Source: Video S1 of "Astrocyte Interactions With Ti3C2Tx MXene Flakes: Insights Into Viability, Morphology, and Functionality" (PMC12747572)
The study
The authors add flakes of the two-dimensional material Ti3C2Tx MXene to cultured cortical astrocytes from newborn rats, and examine flake contact with the cells, cell viability, cell shape and calcium signalling.

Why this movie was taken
It belongs to the calcium imaging part. The file has no descriptive caption; the label in the frames includes "nomxene" and "endog", so this appears to be a control well without MXene, recorded without an applied stimulus. Cells are loaded with the calcium dye Calbryte 520 AM (green, brighter when calcium rises). It is a single zoomed-in view of a larger field; the blue boxes at top left are the viewer's zoom indicator. Recordings were made at 10 frames per second for 5 min; the printed counter runs from frame 2410 to 2550 of 3002, so about 14 s near the end of the recording. Many movie frames are repeats. Scale bar 150 µm.

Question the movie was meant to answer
Does calcium signal in individual untreated astrocytes change over time, and if so in which cells, where in the cell and how fast?

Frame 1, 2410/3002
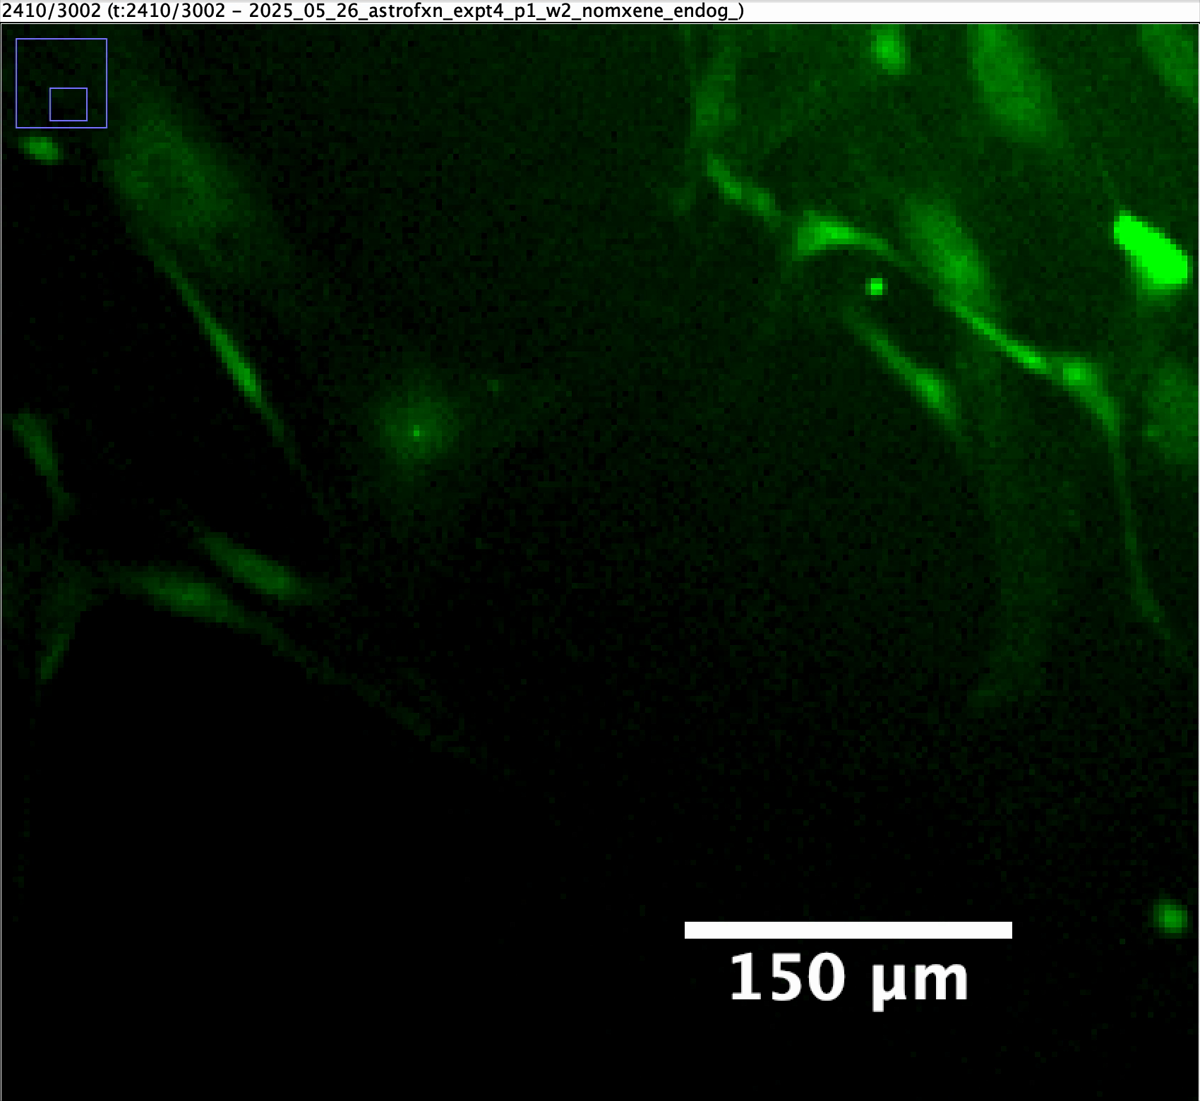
These are cortical astrocytes from newborn rats, non-spiking glia that signal largely through cytosolic calcium. In astrocytes generally, metabotropic receptors such as those for ATP or glutamate drive IP3 production, IP3 receptors release calcium from the endoplasmic reticulum, and SERCA and plasma-membrane pumps then clear it. Rises can occur without a stimulus, stay within one process or fill the cell, and spread to neighbours through gap junctions or released ATP. In this apparently MXene-free, unstimulated well, the recording asks how much of that activity the cells generate on their own, the baseline for judging the flakes.

The culture is sparse and mixed in shape: slender cells extend long processes, some meeting or overlapping neighbours, while broader, flatter cells spread so thinly that their edges fade into background. One flat cell, lying apart between the two groups, shows only a weak glow over its centre with a tiny bright point, probably a dye-rich organelle or debris; its low signal fits resting calcium. Calbryte 520 is not ratiometric, so brightness also follows cell thickness and dye loading. The intensely bright compact cell among the denser group may therefore be thick, heavily loaded or calcium-overloaded; a single frame cannot separate these, and only change over time will reveal signalling.

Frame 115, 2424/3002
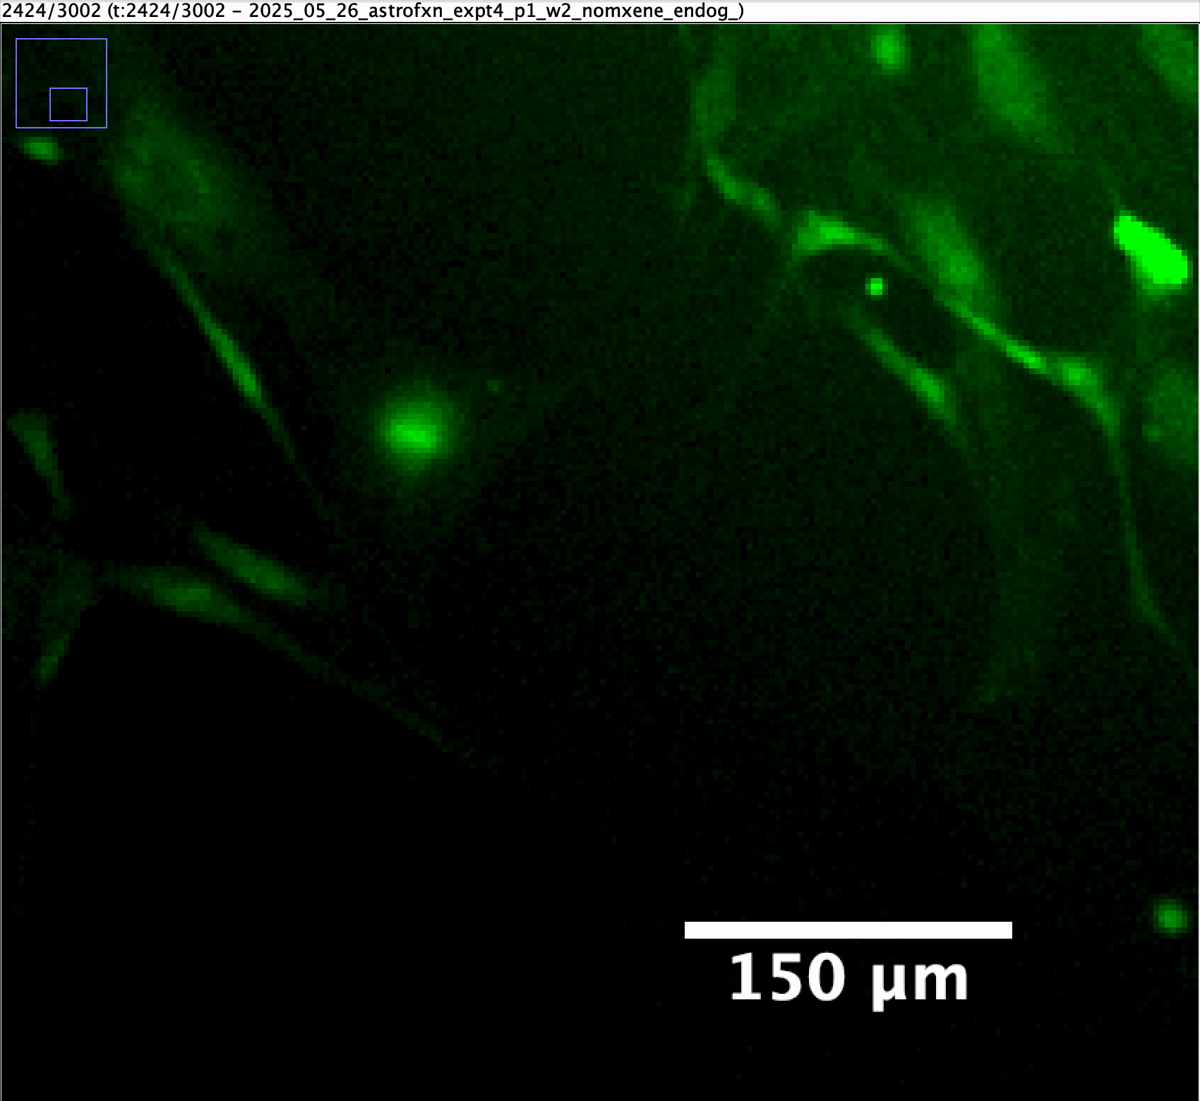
The flat astrocyte between the two groups has begun a spontaneous calcium rise: Calbryte 520 brightens strongly over its centre in about 1.4 s, while its neighbours in both groups show no comparable change. The cell stays put, so calcium entering the cytosol explains this better than rounding up or a focus shift, and its earlier dimness now looks like true resting calcium.

The rise starts gently after about half a second, then steepens, with its largest steps in the last two tenths of a second. That acceleration suggests positive feedback, probably IP3 receptors that calcium itself sensitises, so release from the endoplasmic reticulum recruits more release; entry across the plasma membrane could also contribute.

The early glow grows within a few micrometres of the tiny bright point, but the point itself abruptly stops standing out at about 0.8 s, before the steep phase. It may have been a small local release site that helped start the event, or an organelle that moved; the thick centre would brighten first in either case. The thin margins change little so far. No wave arrives from a visible neighbour, favouring a cell-autonomous trigger, although locally released ATP would be invisible.

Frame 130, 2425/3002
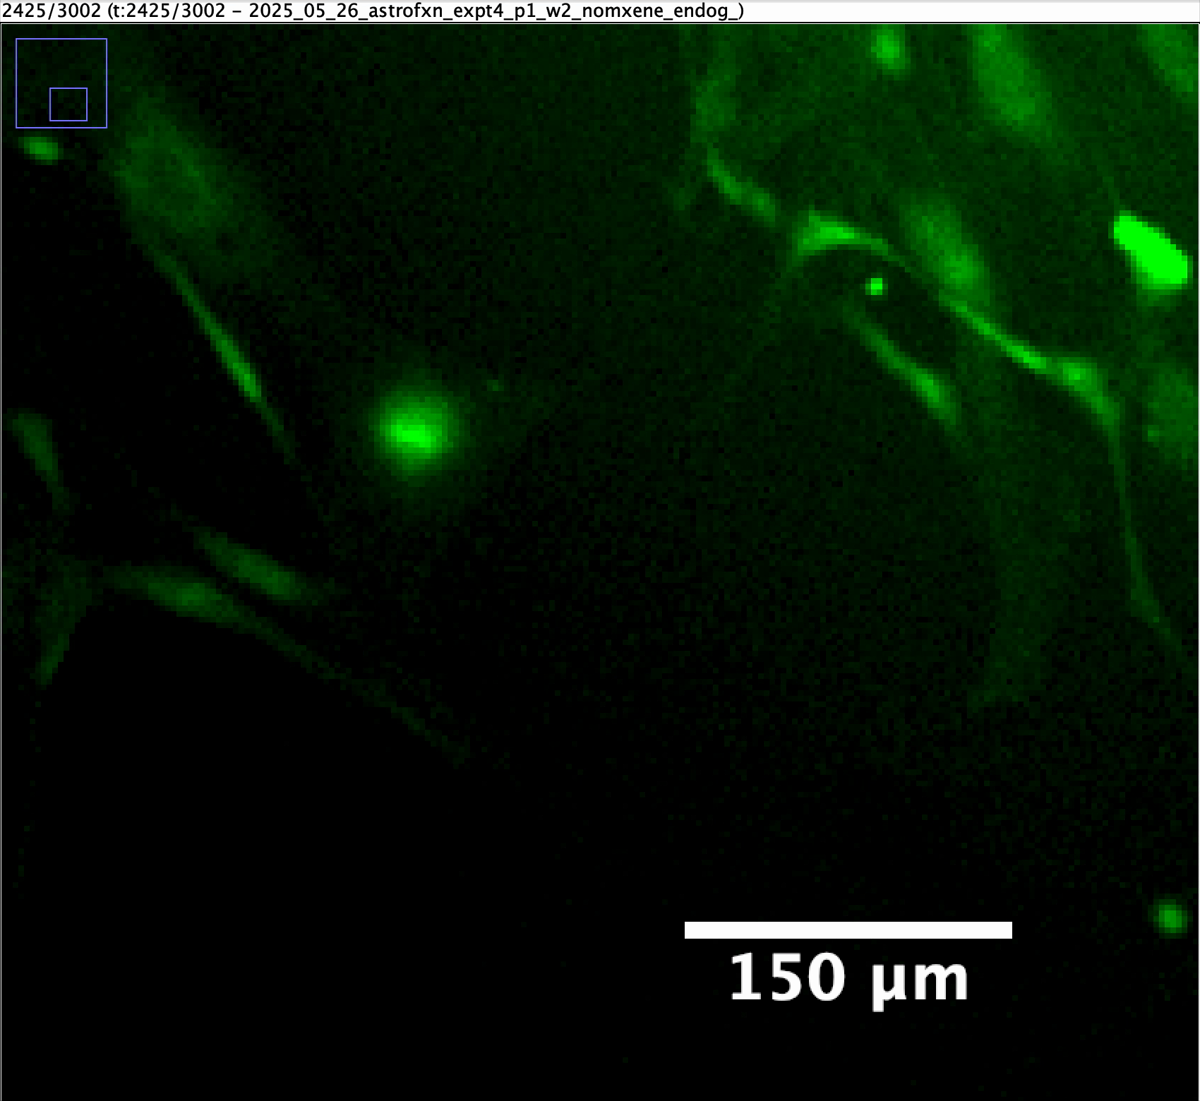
The flat astrocyte is still on the rising phase of its calcium transient. In a single 0.1 s step, Calbryte 520 brightens again over the cell body, so calcium is still entering the cytosol faster than SERCA and plasma-membrane pumps remove it. The brightest part now reaches the top of the display range, so further increase there could be hidden, and the dimmer surrounding cytoplasm becomes the better guide.

That surrounding cytoplasm also brightens on several sides of the centre, across a cell body roughly 30–40 µm wide. Calcium waves between cultured astrocytes travel about 9–23 µm/s (PMC5640625), only one or two micrometres in this time. The near-simultaneous gain across the cell body therefore fits release already under way at many endoplasmic reticulum sites better than a front just leaving one spot, although blurred light from the thick centre could contribute. The gain falls off with distance and is barely detectable beyond about 40 µm, so the outer cytoplasm has not yet joined in. Neighbouring astrocytes show no matching rise, so the event remains confined to this cell so far.

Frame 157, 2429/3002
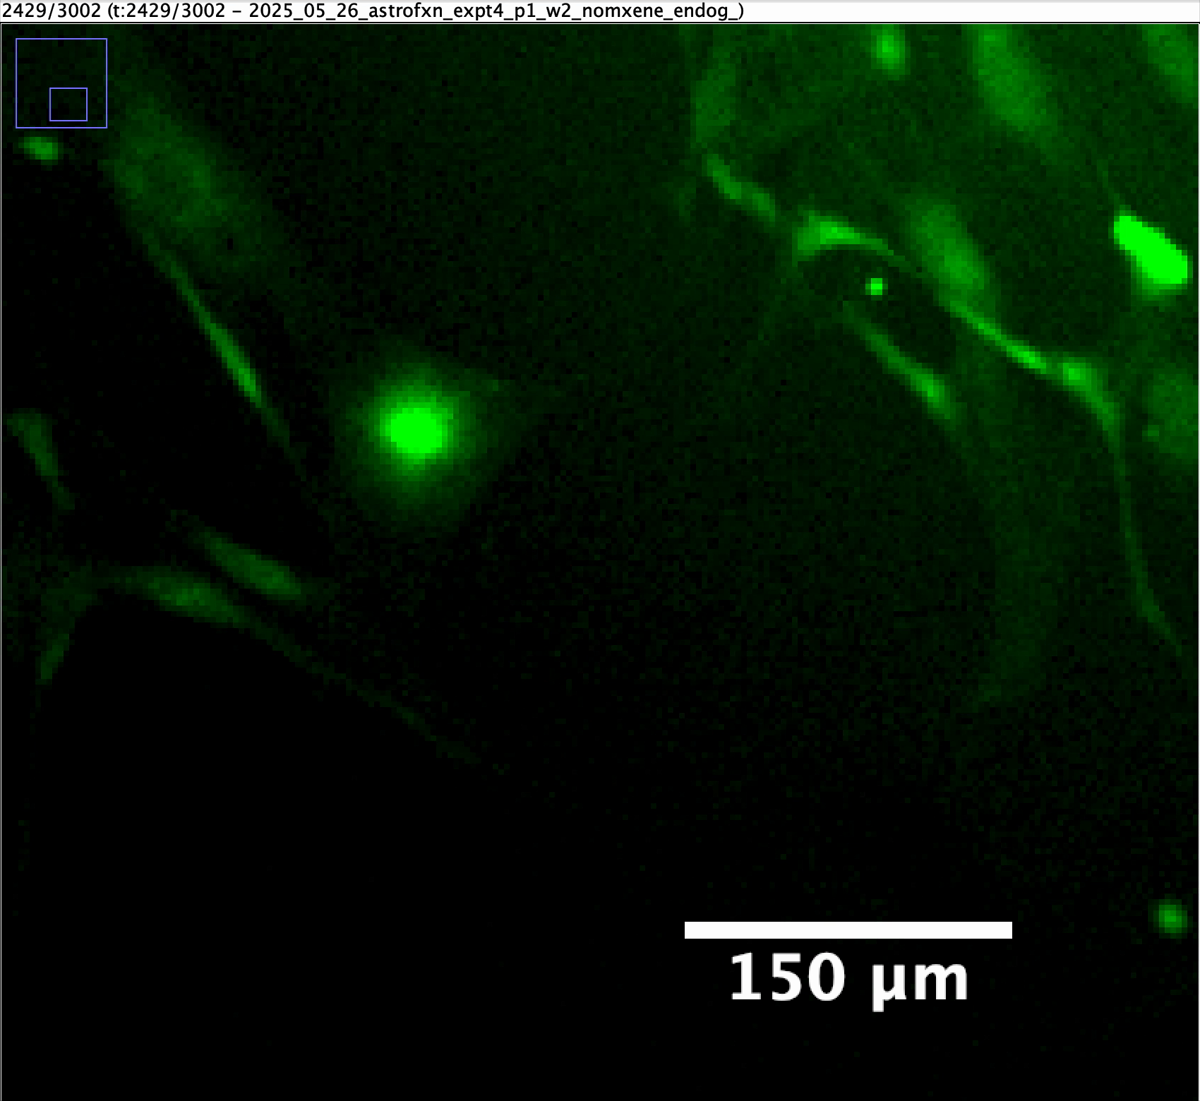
The astrocyte's calcium rise now spreads from the cell body into its thin margins. Over 0.4 s the surrounding sheet of cytoplasm brightens enough to show an angular outline, with straight edges up to about 50 µm from the centre. Blur from the bright centre would make a round halo, so those edges indicate calcium-bound dye in the margin itself.

The spread has an order. Cytoplasm about 30 µm from the centre was already brightening at the start of this interval, that at 40–50 µm begins only during it, and the outermost tips have not yet responded. No sharp front is visible, but this sequence fits release recruited progressively outward, as calcium or IP3 diffusing from the cell body excites the next stretch of endoplasmic reticulum; calcium entry across the plasma membrane is also possible. It argues against release switching on everywhere at once. The fully bright core widens largely because more of the cell body exceeds the display limit, so the peak cannot be judged there. Neighbouring astrocytes still show no matching rise.

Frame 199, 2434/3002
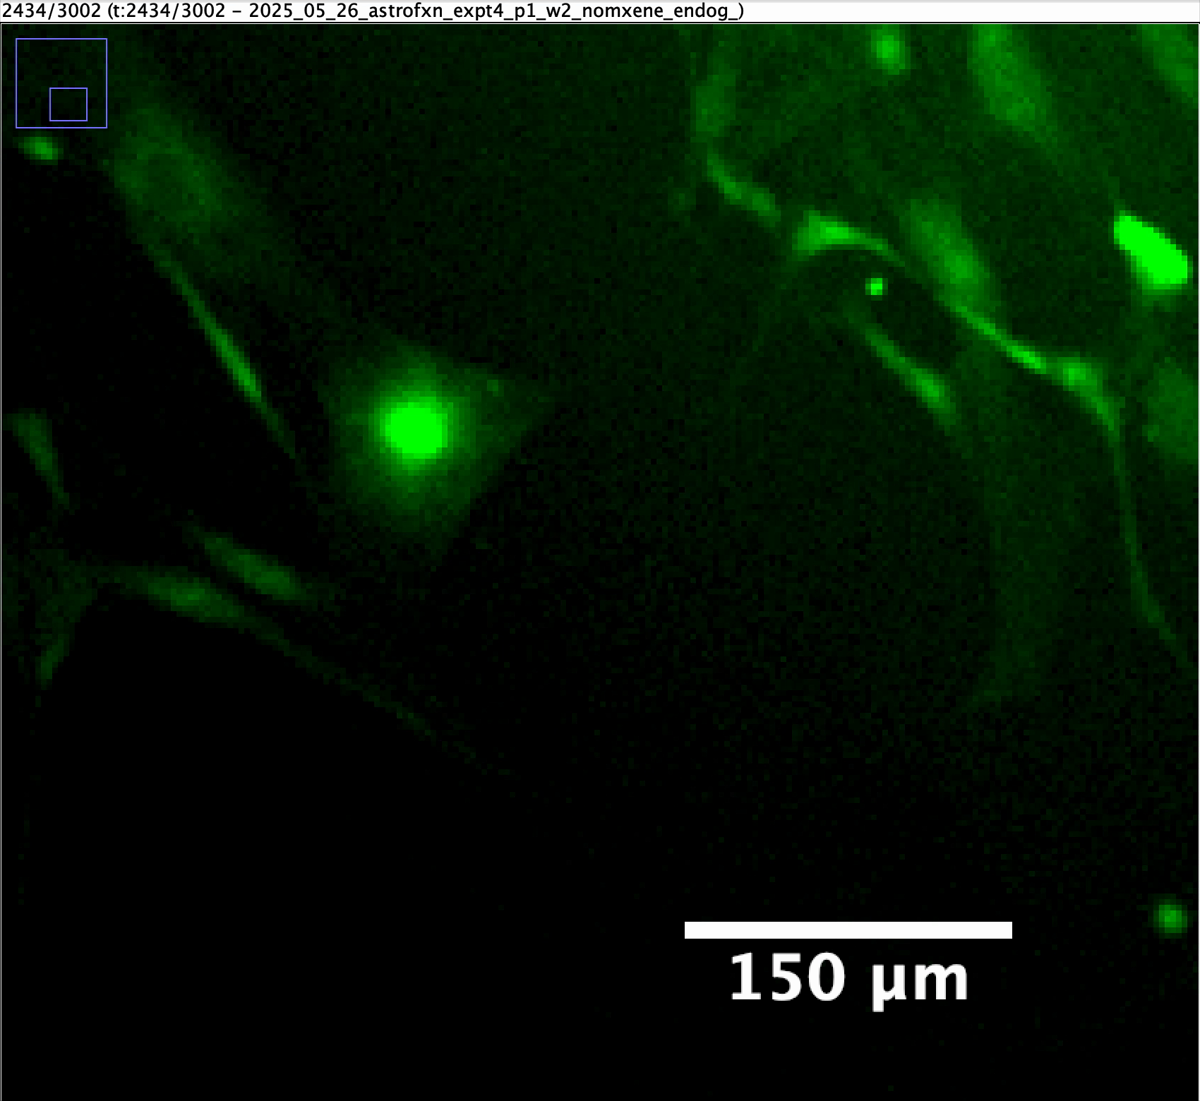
The astrocyte's calcium transient is now growing, in proportion, mainly in its periphery. Over 0.5 s the thin cytoplasm brightens progressively out to a pointed corner about 60 µm from the centre, while the display-limited core widens only slightly. Signal just outside that core also changes less than before, so the cell body may be nearing its peak. The margins lag it by more the farther out they lie: the sheet 35–45 µm out is well into its rise, whereas cytoplasm beyond about 55 µm has only just begun to brighten, some 0.8 s after cytoplasm about 30 µm out.

The clearer polygonal outline is existing cytoplasm becoming visible as its dye binds calcium; a cell cannot spread tens of micrometres in half a second. Nor could calcium-bound dye diffuse that far from the cell body in this time, which supports local calcium release or entry in the margin. A small spot in one margin also brightens along with the cytoplasm around it, perhaps a thicker fold or a reticulum-rich site, but it does not seed a visible wave. Neighbouring astrocytes show no matching rise, so there is still no sign of intercellular spread.

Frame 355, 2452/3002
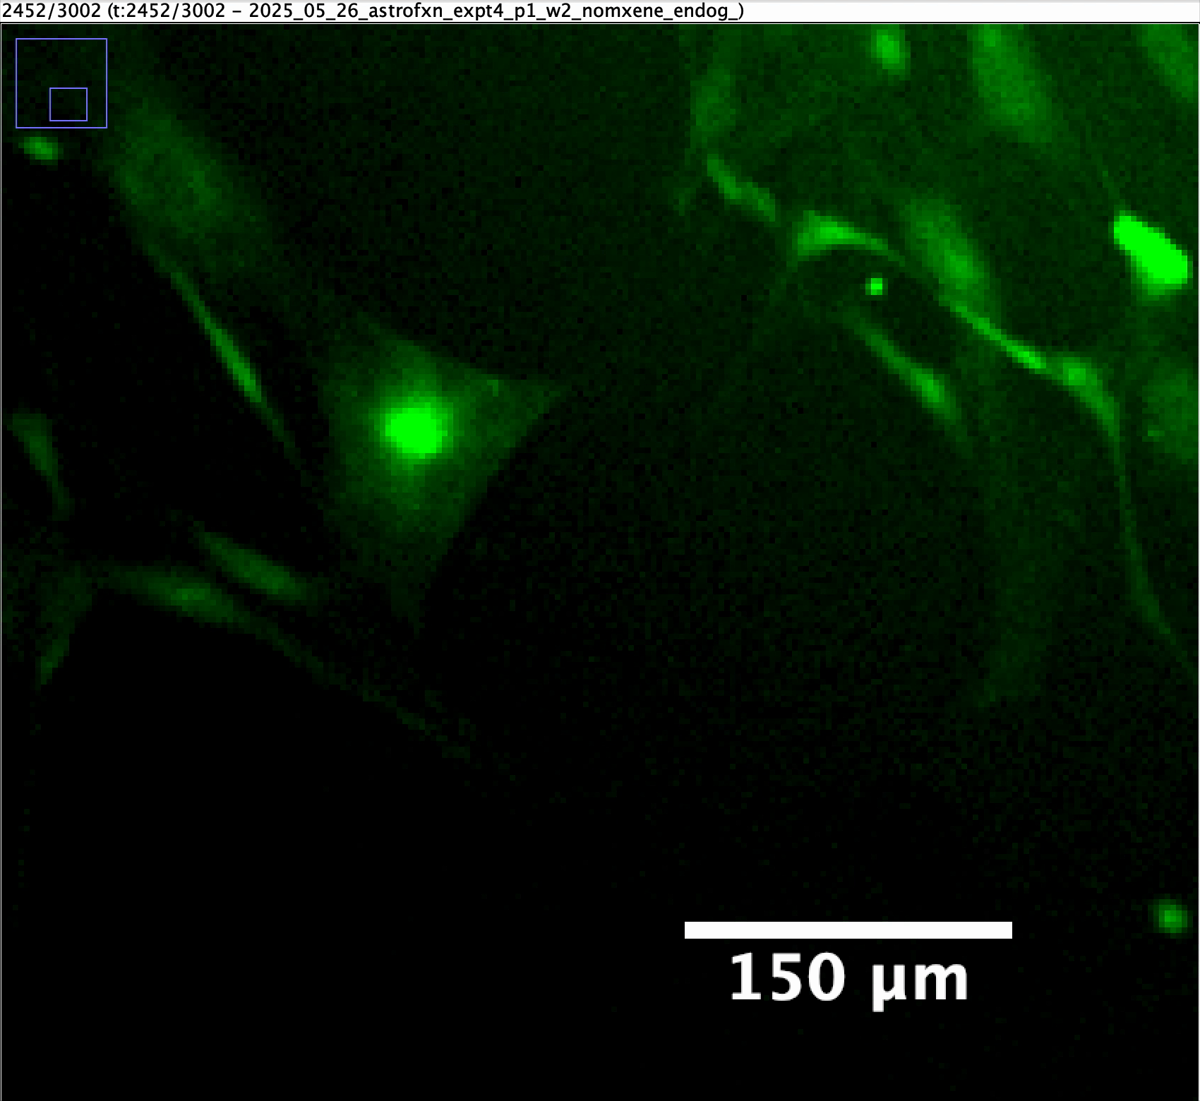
The astrocyte's calcium transient has turned over in the cell body while its outer cytoplasm is still filling. Within the first half second the cell body reaches its maximum, about 1.5 s after the steep rise, and by the end the display-limited core has lost about a third of its area while the rim around it dims. Removal now exceeds supply there. SERCA and plasma-membrane pumps are probably gaining the upper hand as high calcium inhibits IP3 receptors and stores partly empty, although the true peak at the centre remains hidden.

The turnover also moves outward. Cytoplasm 35–45 µm out brightens during the first second or so and then levels off, while the tips beyond 55 µm are still brightening at the end. Calcium-bound dye now reveals tapering corners about 70–80 µm from the centre, joined by concave edges typical of a cell stretched between adhesions. With each zone scaled to its own maximum, so that thinness matters less, the half-rise travels from about 20 to 60 µm in about 1.4 s, roughly 30 µm/s and slower toward the tips. That fits a regenerative calcium wave or spreading IP3. In astrocytes in living mouse cortex, calcium likewise flows outward once the cell body is activated (PMC11649242). Neighbouring astrocytes still show no matching rise.

